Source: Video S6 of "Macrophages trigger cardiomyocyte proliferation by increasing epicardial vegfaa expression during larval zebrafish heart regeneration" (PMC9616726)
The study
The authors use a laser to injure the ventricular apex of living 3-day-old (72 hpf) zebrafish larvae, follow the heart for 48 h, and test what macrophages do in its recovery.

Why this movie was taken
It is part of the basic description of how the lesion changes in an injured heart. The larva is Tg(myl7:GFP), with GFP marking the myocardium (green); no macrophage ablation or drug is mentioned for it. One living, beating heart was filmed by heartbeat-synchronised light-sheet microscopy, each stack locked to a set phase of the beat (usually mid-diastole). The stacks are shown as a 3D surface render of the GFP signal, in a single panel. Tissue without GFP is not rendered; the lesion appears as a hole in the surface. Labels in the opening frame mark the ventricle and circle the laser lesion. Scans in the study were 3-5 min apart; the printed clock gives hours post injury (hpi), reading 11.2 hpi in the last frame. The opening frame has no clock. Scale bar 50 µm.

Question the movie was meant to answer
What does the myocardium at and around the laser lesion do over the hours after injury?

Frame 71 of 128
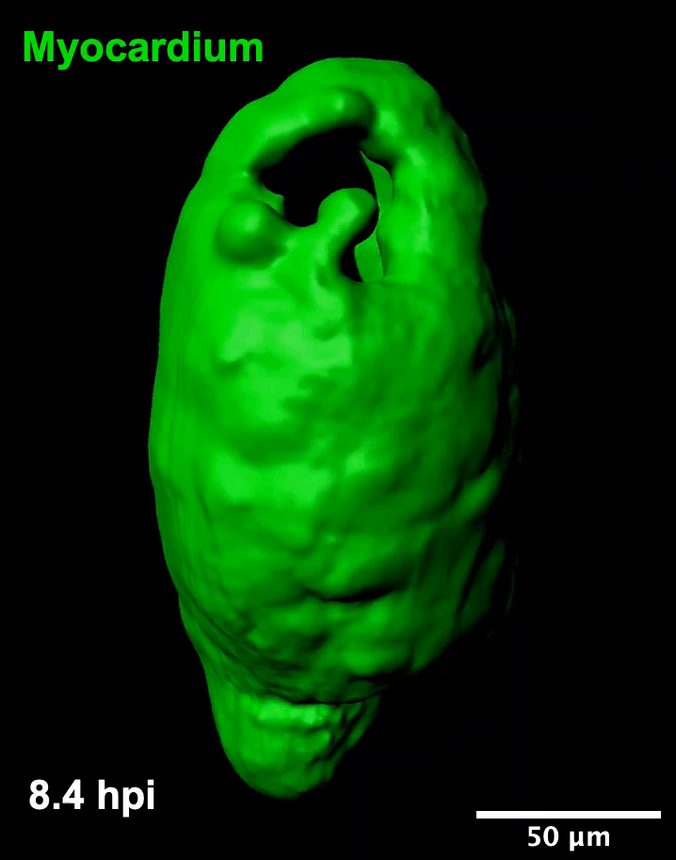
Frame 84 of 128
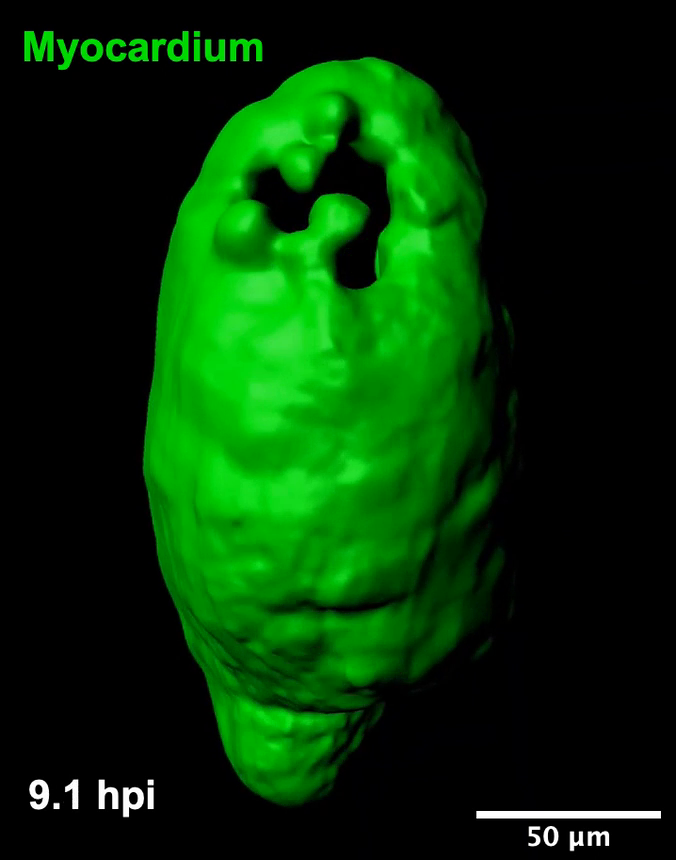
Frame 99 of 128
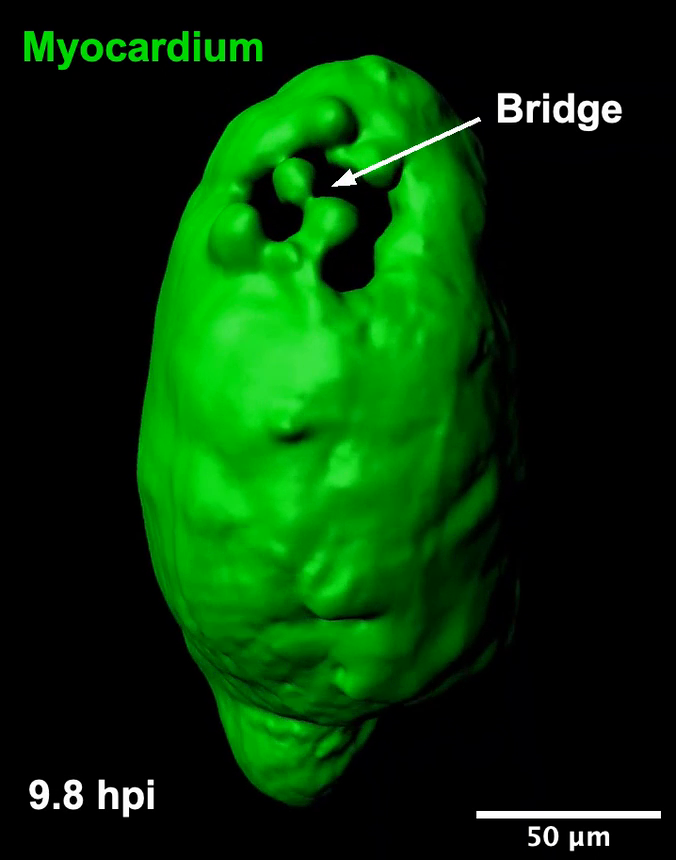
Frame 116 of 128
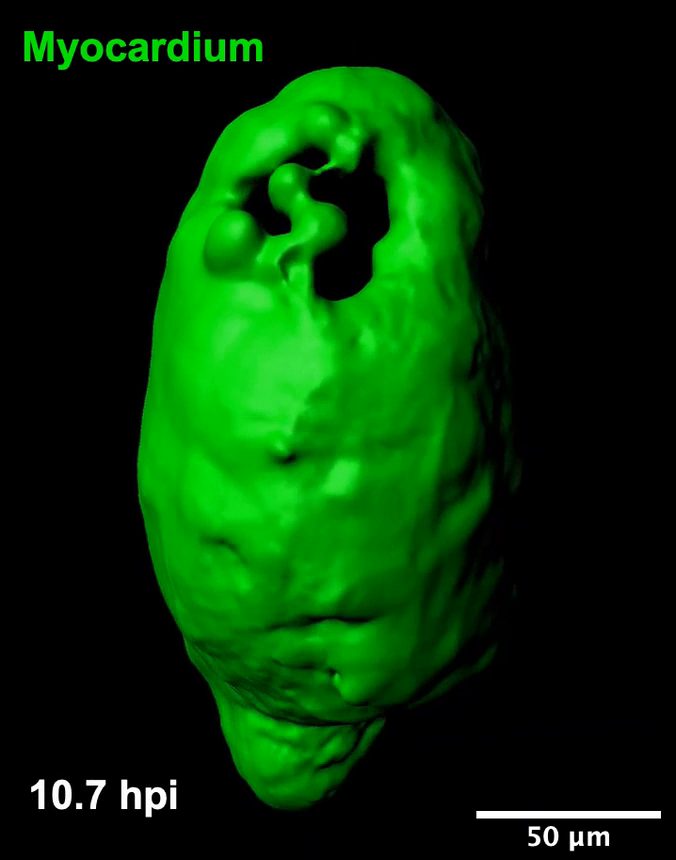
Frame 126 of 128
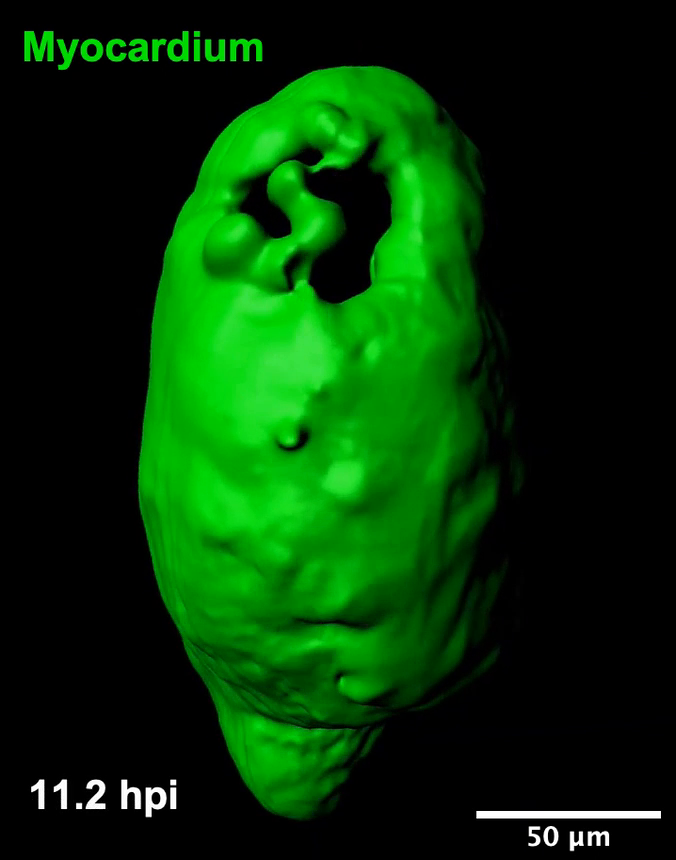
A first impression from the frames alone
The bridge's basal foot splits, apparently shifting its anchorage toward the side bud. Seen: a pit opens in the foot by about 10.4 hpi, shallows around 11.0 and is deepest at 11.2, when a thick root runs to the edge of the side bud and only a slender link reaches the basal margin. This follows thickening of the waist. Inference: the bridge may pull on its foot, thin its original attachment and move load onto the side bud. Other explanations are a dying or thinning cell in the foot, or a third opening forming in the myocardium. A bridge that weakens its own root as it matures would differ from simple zipper-like closure.

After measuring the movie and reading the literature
Pit opens in foot of healing heart-muscle bridge
In one injured fish heart, the base of a new muscle bridge across the wound develops a pit that leaves one broad and one thin attachment, but nothing measured shows that the bridge pulled it open or moved its anchorage.

Cause was not testable here: no raw stacks, later frames, junction or death reporters, or cutting experiments are available. Everything below rests on one bridge in one heart.

After a laser wound, heart muscle at the rim of this larval ventricle sends buds into the gap, which join as a bridge. The question is whether the bridge's base then splits and changes its anchorage.

A pit does open in the basal foot. A faint groove is visible from about 9.8-10.1 hpi, earlier than first described. From 10.4 to 11.2 hpi the pit darkens at 6 of 6 successive stacks. The reported shallowing near 11.0 hpi is a change of shape, not of darkness. At one fixed threshold, the muscle between pit and main hole narrows from 7.1 to 1.5 um. Whether the pit perforates the wall cannot be seen.

The proposed shift of anchorage is weaker. The root toward the side bud does not thicken consistently: it gains slightly at one threshold and loses at another. The foot above the pit stays about 10 um thick. What changes is loss of the other link. Buds and bulb show only jitter of up to about 2.5 um and no sustained approach, although tracking was not corrected for heart motion and tension without movement remains possible.

Two facts favour a plainer account. The main hole advances on the foot from its other side by about 5 um after allowing for drift of the body outline, though only about 2 um of this falls while the pit forms. And dark pits occur in intact wall far from the wound, at two sites in 15 of 42 stacks; one vanishes after three. Surfaces drawn on absolute intensity can turn small dips into hard-edged hollows. Gradual deepening argues against a one-stack glitch. Death of a border cell is also possible: the paper documents it there, but it is unlabelled in this movie.

The other movies do not settle it: 0 of 3 shows the same pit and none is a fair test. The membrane-labelled foot in S7 looks forked for a time, but this is an impression.

The paper pictures the pit without remarking on it. Its Fig. 3G panel at 1:30 closely resembles frame 124 and shows the slot and both roots. That panel time also disagrees with the movie clock of about 11.1 hpi, so rates are uncertain. The nearest other paper, on the same injury, describes bridging that gradually seals the wound, with no root splitting in the passages read. What remains new is the pit's time course in one heart, most likely ordinary border-zone remodelling.

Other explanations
1. Render, threshold or heart-phase dent without tissue change, about 20%. For: in the intact wall window, a dark pit (local contrast above 120) is present in 15 of 42 stacks, as 2 separate sites; one appears fully formed, lasts 3 stacks (49-54) and vanishes, the other appears at frame 96 and persists in 12 of the 13 stacks to 126. Against: the foot pit deepens gradually and keeps its place; silhouette area does not fall (194,892 px at frame 84, 196,761 at 126), weak evidence against global bleaching.
2. Traction by the bridge splits its foot and moves load to the side bud, about 10%. The deciding test (cutting and recoil) cannot be run. For: the waist thickens before the pit deepens. Against: over frames 96-126 the bulb moves at most 5 px, and the side and upper buds up to about 8-9 px (2.5 um) with back-and-forth jitter and no sustained approach to the bulb; foot thickness is constant; the side-bud root does not thicken. Going the other way: tracking was not corrected for heart motion, and tension without movement is not excluded.
3. A dying or extruding cardiomyocyte in the foot, about 10%. For: TUNEL+ border cells at 6 hpi (Fig. 2B,C,G,H), expulsion of necrotic cells, an apoptosis label in S7. Against: no GFP fragment is seen leaving the pit; there is no death label in this movie.
A gap between two cells that built the foot would look the same and falls within the best reading.

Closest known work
PMC9616726 (source, opened): the nearest. Same heart, budding and bridging, and the pit visible but unremarked in Fig. 3G.
PMC8601713 (Kaveh 2021, passages opened): nearest other paper. Same larval laser model; wound-bordering cardiomyocytes protrude and bridge across the wound, gradually sealing it (Fig. 5E,H, Movie 7; figures not viewable here). No basal split or changed attachment in the passages read.
PMC12019606 (passages opened): adult cryoinjured slices; border-zone cardiomyocytes extend and retract filopodia-like structures. No bridge foot.
PMC4309897 (passages opened): cultured epithelium closes gaps with suspended contractile sheets; precedent for tension only.
PMC3819623 (passages opened): founding laser model; no bridge dynamics.
Left as new: only the time course of the pit and thinning link, in one heart.

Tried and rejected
Tested whether dark pits are peculiar to the foot: they are not (2 other sites, 15 of 42 stacks). Template-tracked five landmarks for pulling: no sustained approach. Widths re-measured at six thresholds because the first used mixed ones. Total hole area was not used as lesion size, since the far wall drops in and out of the render. Pocket brightness in S7 was discarded: the window clips the open lesion, and arrows and drift confound it. Waist widths after frame 99 were discarded because the nearest-point pair jumps. My first statement that no figure shows the pit was wrong and is withdrawn. Five literature searches returned no paper on splitting of a cardiomyocyte bridge root; only titles and abstracts were searched.

